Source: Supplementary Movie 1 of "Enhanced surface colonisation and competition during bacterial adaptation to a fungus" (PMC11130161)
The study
The authors repeatedly co-cultured the bacterium Bacillus subtilis with the filamentous fungus Aspergillus niger on agar for 10 weekly transfers, always with fresh fungal spores, then compared evolved bacterial isolates with the starting strain (the ancestor, B. subtilis DK1042) in their behaviour next to the fungus.

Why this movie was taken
It shows the unevolved ancestor, as the reference for a matching movie of an evolved isolate. Time lapse of one 45 mm petri dish of LB agar, a single greyscale view without fluorescent markers. The ancestor is spotted in the middle; A. niger N402 was streaked above and below that spot one day earlier. For this type of assay the methods give a gap of about 10 mm between the fungal streaks and incubation at 28 °C. The frame interval and total duration of the movie are not stated, and there is no printed clock or scale bar; the dish diameter is the only scale.

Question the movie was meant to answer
How do the ancestor bacterial colony and the fungus each grow and occupy the agar surface over time when they share a plate?

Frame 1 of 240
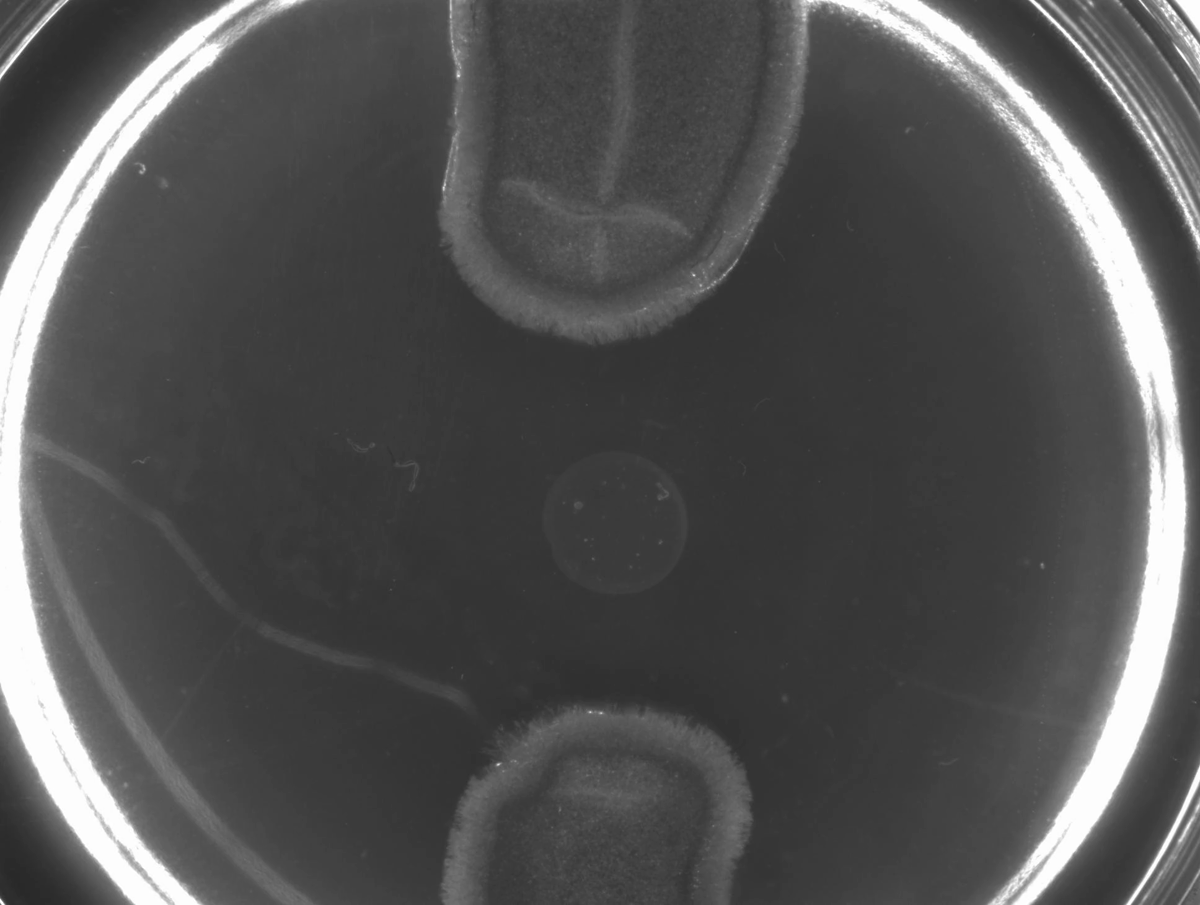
Two microbes with different ways of taking territory share this plate. *Aspergillus niger* extends hyphae at their tips and branches behind them, building a mycelium that can later raise dark conidiophores. *Bacillus subtilis* spreads as a population: its cells divide, and strains related to this ancestor can swarm or make a matrix-bound biofilm and secrete the lipopeptides surfactin, a wetting agent, and plipastatin, an antifungal. In other work, *A. niger* acidifies its surroundings with organic acids. Both compete for the same LB nutrients, so the test is who occupies the open agar, and whether either halts the other at a distance or only on contact.

The fungus has a day's head start. Both streaks are already continuous mycelium, with a paler, fringed margin where young hyphae probably push outward, and no dark spore layer is evident. The bacteria are still a faint, smooth disc about 5–6 mm across, essentially the drop's footprint, with too few cells to scatter much light. Roughly 4 mm of agar separates them from each fungal front, so there is no contact and no visible inhibition yet. The bands running in from the rim do not connect to the bacterial spot and are probably marks in the agar surface, not growth.

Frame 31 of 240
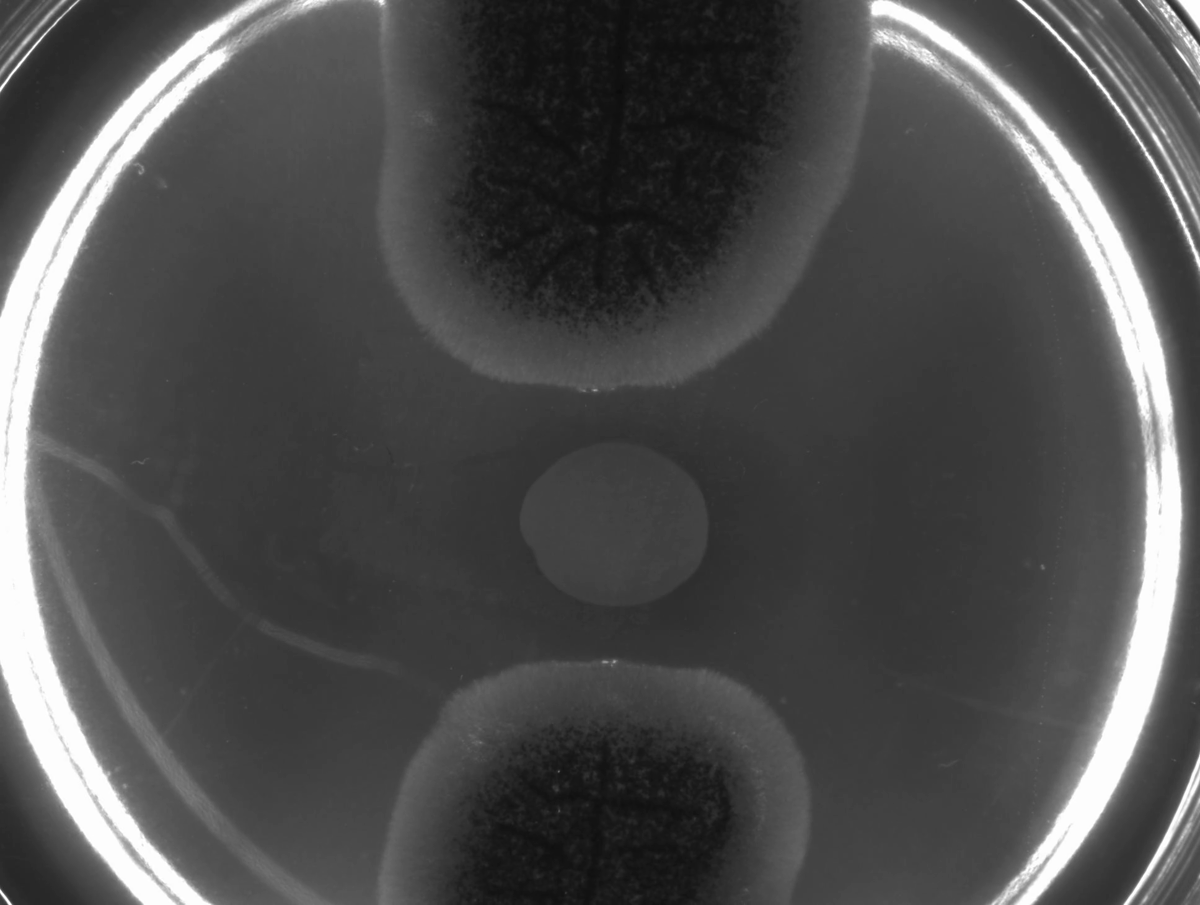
Both partners have grown, and each already seems to be affected by the other before contact. In *A. niger*, the older mycelium has switched to conidiation: dark specks appeared first in the interior and merged into a near-continuous layer, consistent with conidiophores maturing melanised spores, while the rim stays pale and vegetative.

The *B. subtilis* population thickened within its footprint, with a raised edge and scattered dense patches, then became an even film about 7 mm wide but only 6 mm along the axis between the fungi. A small lobe bulges toward one corridor, beside a notch inherited from the drop's edge.

The agar itself now reports both neighbours: it turned slightly paler in a zone that spread out from the mycelia well ahead of their tips, but stayed dark in a halo around the bacteria. Something from the fungus, probably acid, may be making the medium turbid while bacterial products counter it; brightness alone cannot tell.

Hyphal fronts still advance sideways, but those facing the bacteria have slowed and flattened, leaving roughly 2 mm of agar on each side. That suggests inhibition at a distance, probably by diffusible bacterial lipopeptides such as plipastatin, which stops other filamentous fungi [PMC8573961], though nutrient depletion could contribute. Fungal acid or nutrient uptake might likewise explain the colony's sideways elongation.

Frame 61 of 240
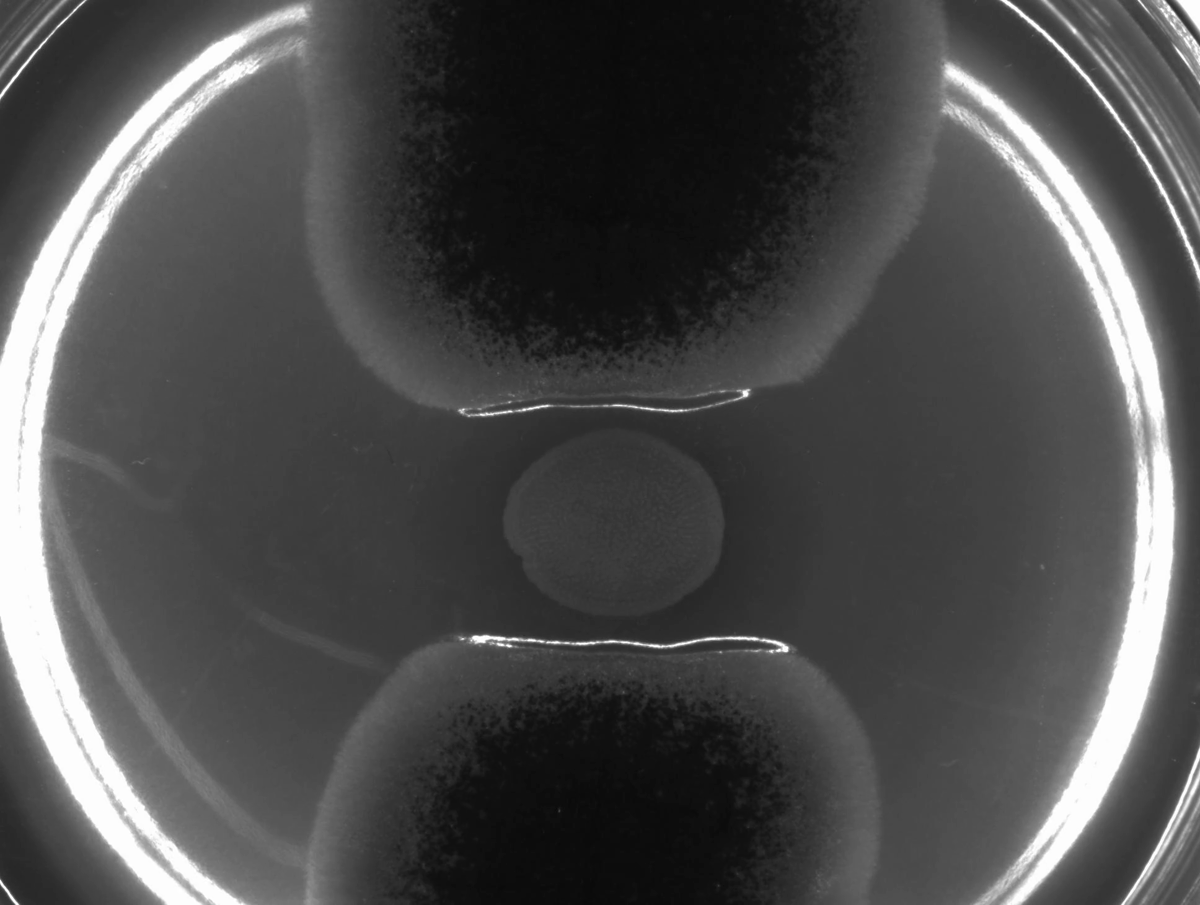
*A. niger* is being held back only where it faces *B. subtilis*: its flanks gained about 3 mm, while the facing fronts gained 1 mm or less and are still creeping. This asymmetry argues for local inhibition rather than a general slowdown. The pale vegetative rim is also narrowest there, so conidiation is catching up with slowed tips.

The faint paling of the agar has swept across the rest of the plate, yet the halo around the bacteria has darkened further. The colony is therefore probably still altering the medium just where hyphae are slowed, though the halo need not itself be the inhibitor.

A glossy border has formed along each restrained front. It began at the point nearest the bacteria and widened to about 11–13 mm, quickly and then more slowly, as expected if something spreading from the colony meets the nearest hyphae first. It is probably a liquid edge, perhaps surfactin-bearing fluid pooling against water-repellent mycelium. Fungal exudate or a raised hyphal ridge could look similar, and the glare reports surface shape, not chemistry.

The bacterial colony grew slowly to about 8 by 7 mm, with no swarming burst, and gained a fine surface texture, possibly early matrix patterning. About 1 mm of agar remains on each side; the fungus closed more of the gap than the bacteria did.

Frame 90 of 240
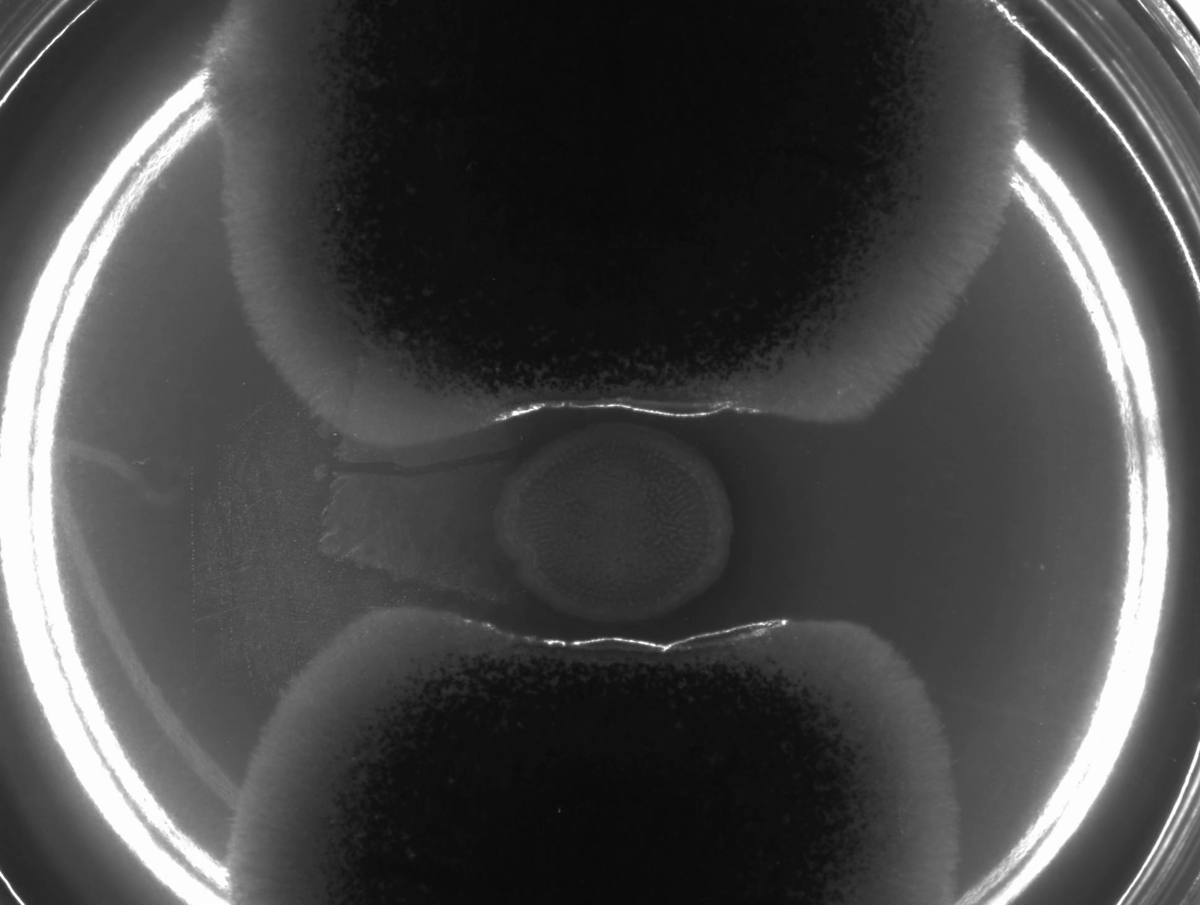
*A. niger* has essentially stopped where it faces the centre of the *B. subtilis* colony, while its flanks gained another 3 mm. Its shoulders have grown past the arrested stretch, making both fronts concave and shortening the glossy borders. Tips only a few millimetres to either side of the colony keep extending, so the fungus is not exhausted; this strengthens the case for short-range inhibition, or depletion, centred on the bacteria. The dark halo in the agar deepened over the same period, consistent with continued bacterial activity there.

The bacteria remain a compact colony that grew slowly to about 8.6 by 7.2 mm. It gained a paler rim around a dimpled, partly radial interior, probably matrix patterning.

The pale, ragged-edged sheet reaching 6–7 mm into one corridor looks like sudden swarming, but it is most likely condensation on the lid. It appears only in this frame, has straight and serrated borders, continues over the mycelium, and matches an outline seen faintly in the same place around frame 31, when the colony was much smaller. A spreading film of cells would follow the colony's edge and grow over successive frames. No bacterial advance into the corridor is therefore shown.

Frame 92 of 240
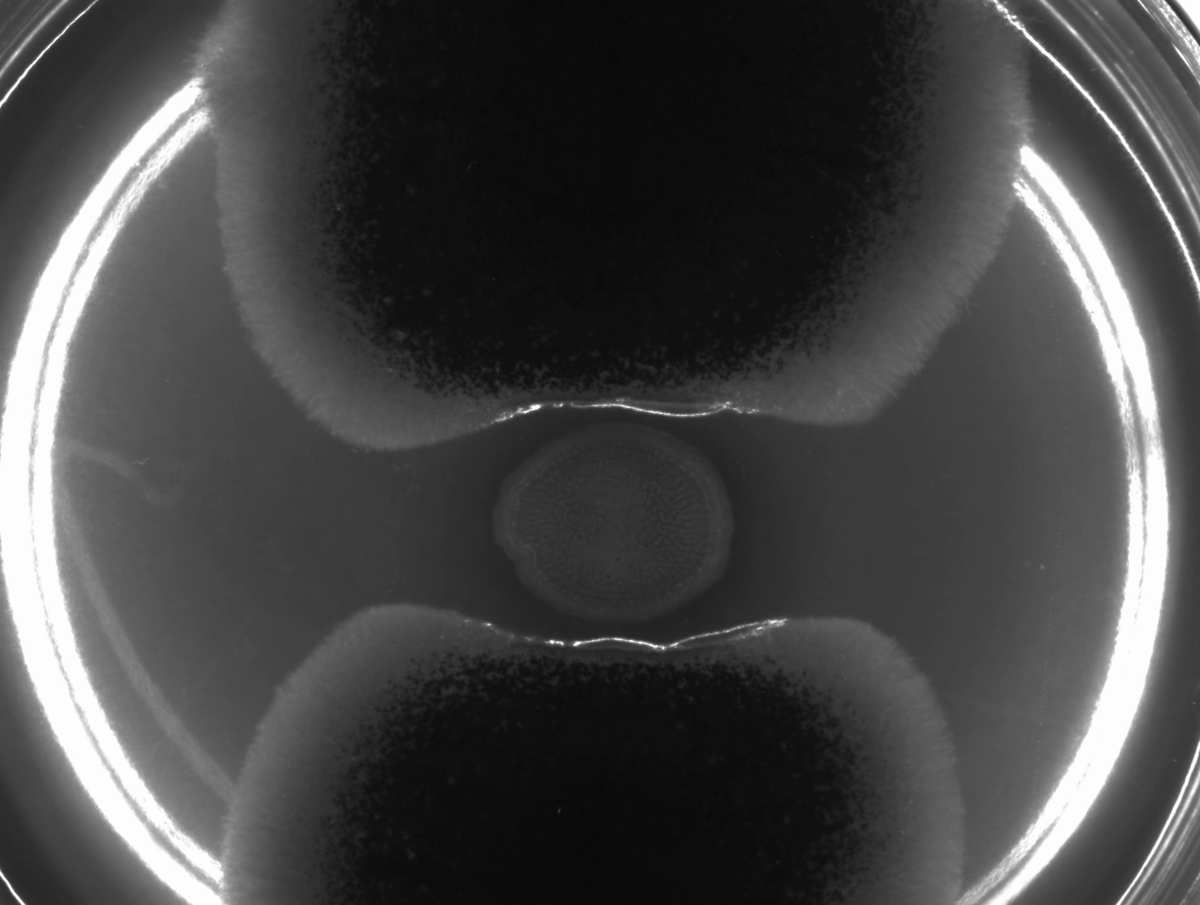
The *B. subtilis* ancestor is still a compact, sessile colony. A haze briefly covered colony, corridors and dense conidiophores alike in the frame between, marking out a straight-sided, serrated patch over the mycelium, then vanished to bare agar. That is how condensation on the lid behaves; cells that had swarmed across the agar would not disappear within two frames, nor lie over conidiophores. Nothing here therefore supports swarming, sliding or a surfactin spill.

The colony keeps its roughly 8.6 by 7.2 mm outline, pale rim and dimpled centre, so growth is too slow to resolve here. *A. niger* continues as before: its flanks and shoulders gained about 0.2–0.3 mm, while hyphae facing the colony's centre stayed put. Local restraint of the fungus thus does not require bacteria to reach it, which still fits diffusible inhibitors, or depleted nutrients, acting across the remaining gap.

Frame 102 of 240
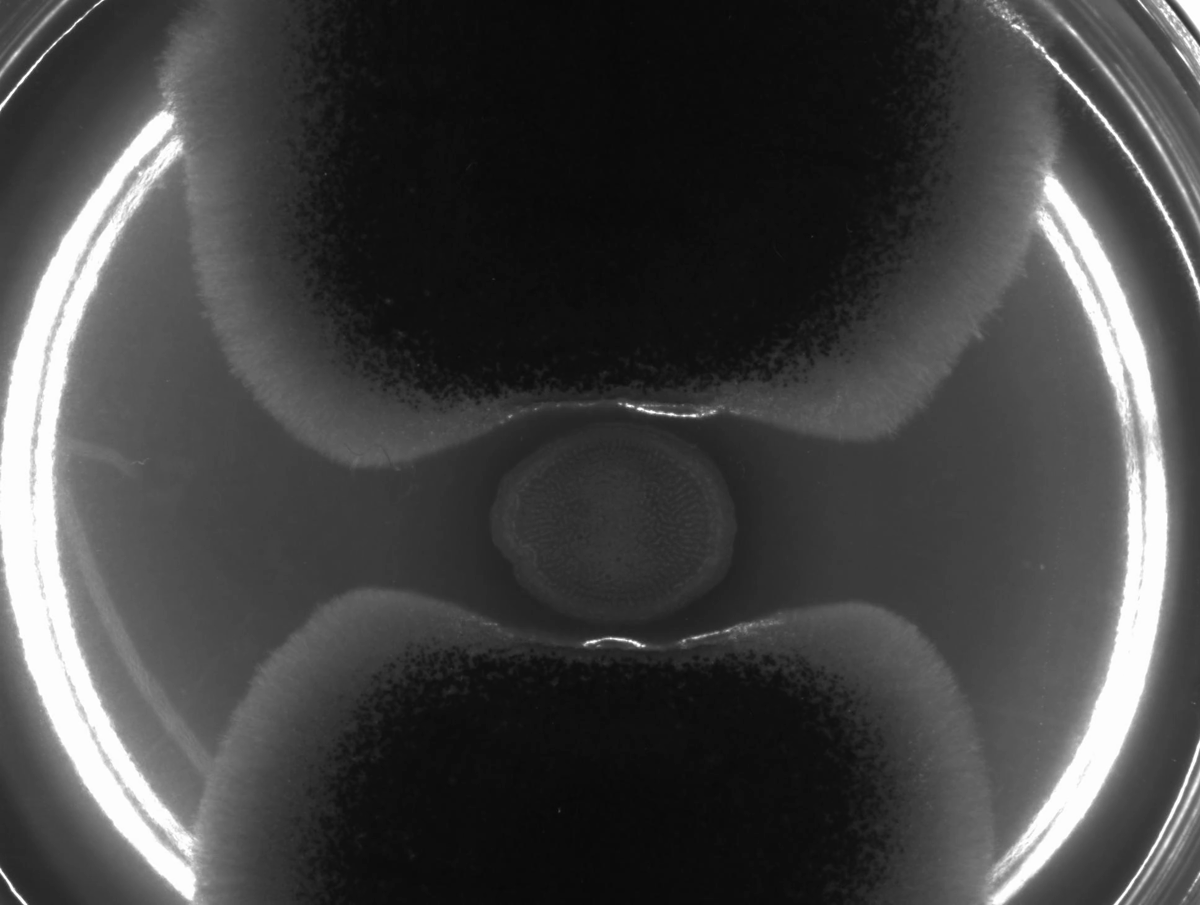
*A. niger* is bypassing the bacterial colony, growing freely wherever hyphal tips are far enough from it. The flanks of both mycelia gained about 1.1 mm, and the shoulders beside the colony about 0.6 mm, while the stretch facing its centre stayed put. This gradation with distance fits a diffusible inhibitor, or a depleted zone, centred on the bacteria. The opposing shoulders now narrow the open corridors on either side of the colony, from about 5.7 to 4.5 mm and 7 to 6 mm. Conidiation follows at the same pace, keeping the pale flank rim about 4.5 mm wide, so development there probably tracks hyphal age.

*B. subtilis* barely expanded, to perhaps 8.8 mm wide, and remains sessile; a brief haze returned and cleared, again consistent with condensation.

The glossy borders broke up and shortened, first toward the shoulders. Advancing hyphae may be covering or absorbing a liquid edge, though drying or a changed surface tilt would also dim it. Restraint at the centre persists regardless, so it does not depend on a continuous glossy border.

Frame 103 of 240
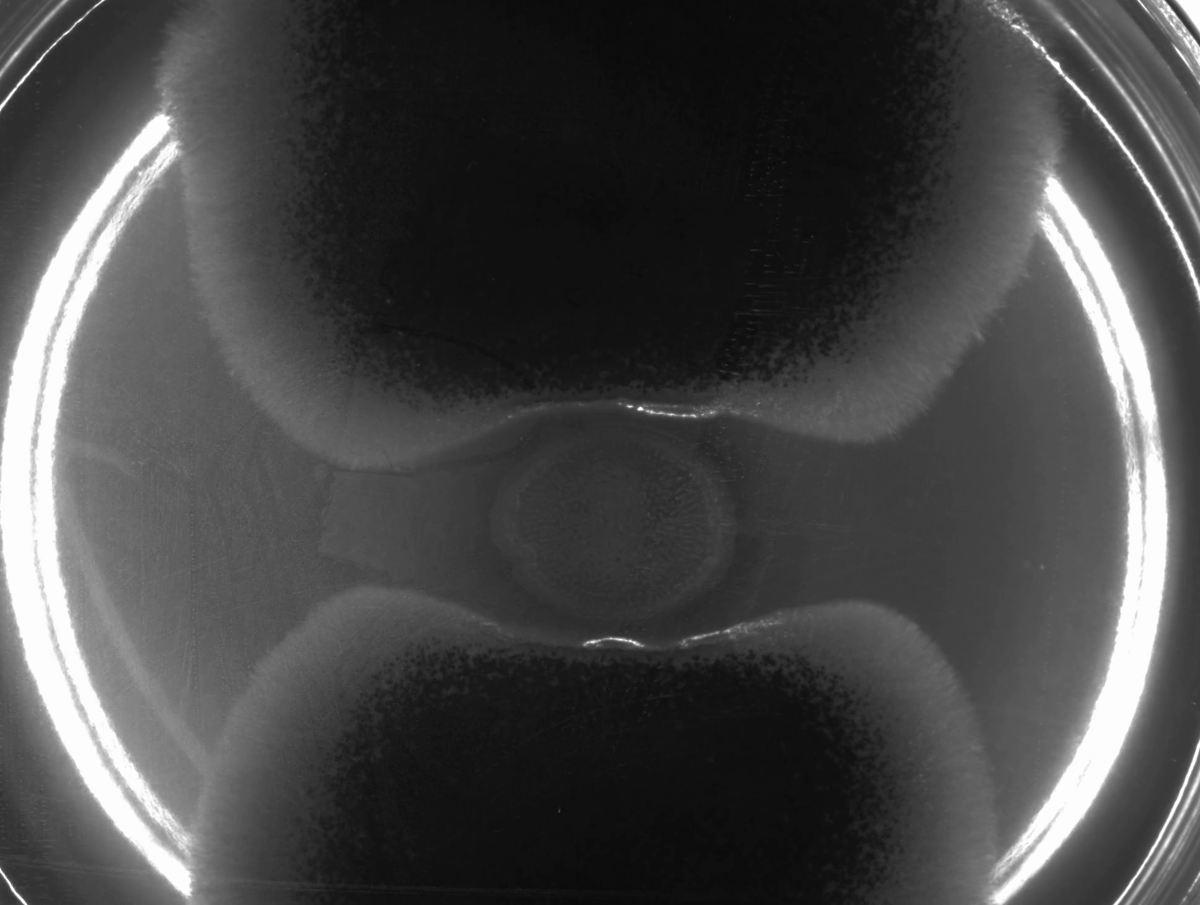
Neither partner measurably advances in this single interval. *B. subtilis* remains a sessile colony about 9 mm wide, and *A. niger* keeps its concave fronts, its pale vegetative rim and the same limit of dark conidiation. The glossy borders facing the colony also persist unchanged.

The ragged-edged patch beside the colony looks like bacteria pouring into the corridor, but it is most likely lid condensation again. It appears in one frame, with the same roughly 6–7 mm reach as the earlier patch that vanished to bare agar, and a swarm would not retreat and then return to the same limit. The surrounding veil also blurs the colony's dimples, and its fine streaks cross the dense conidiophores, so it probably lies above both organisms. A very thin film of cells or surfactant beneath it cannot be excluded here. If cells had really spread, the film should persist and thicken after the veil clears.

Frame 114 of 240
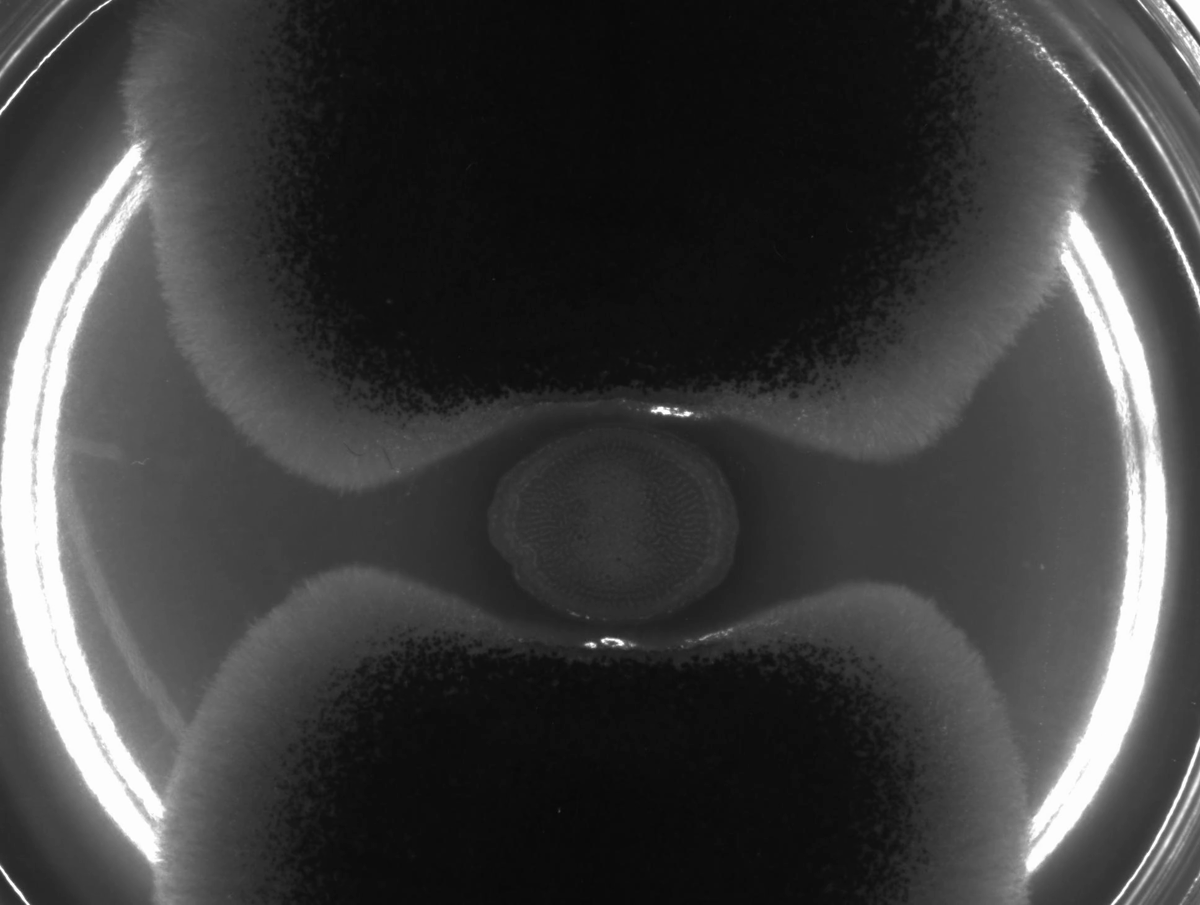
*A. niger* keeps outflanking *B. subtilis* and is starting to close it in, while the dense front facing the colony's centre stays arrested. The outer flanks gained about 1.2 mm and the shoulders 0.7–0.8 mm at a steady pace, narrowing the two corridors from about 4.5 to 2.9 mm and from 6 to 4.6 mm. Shoulder tips advance toward each other without obvious slowing, so the inhibitory or depleted zone probably does not yet strongly restrain growth there. Conidiation follows the flanks behind a similarly wide pale rim.

The haze cleared within two frames to bare agar with no thickening film, so the test set in the last note supports condensation rather than swarming.

*B. subtilis* remains sessile, creeping to about 9.3 by 7.3 mm, with its early lobe retained and its radial dimples sharper. Bright grains now dot the colony edges that face the fungus. At the same time a faint pale fringe is starting to extend from the arrested fronts into the dark strip of agar before the colony. It may be sparse or submerged hyphae passing the arrested edge, or turbid medium encroaching on the bacterial halo, so arrest of the dense front need not mean that nothing crosses the gap. The glossy borders shrank further, yet that front holds without them.

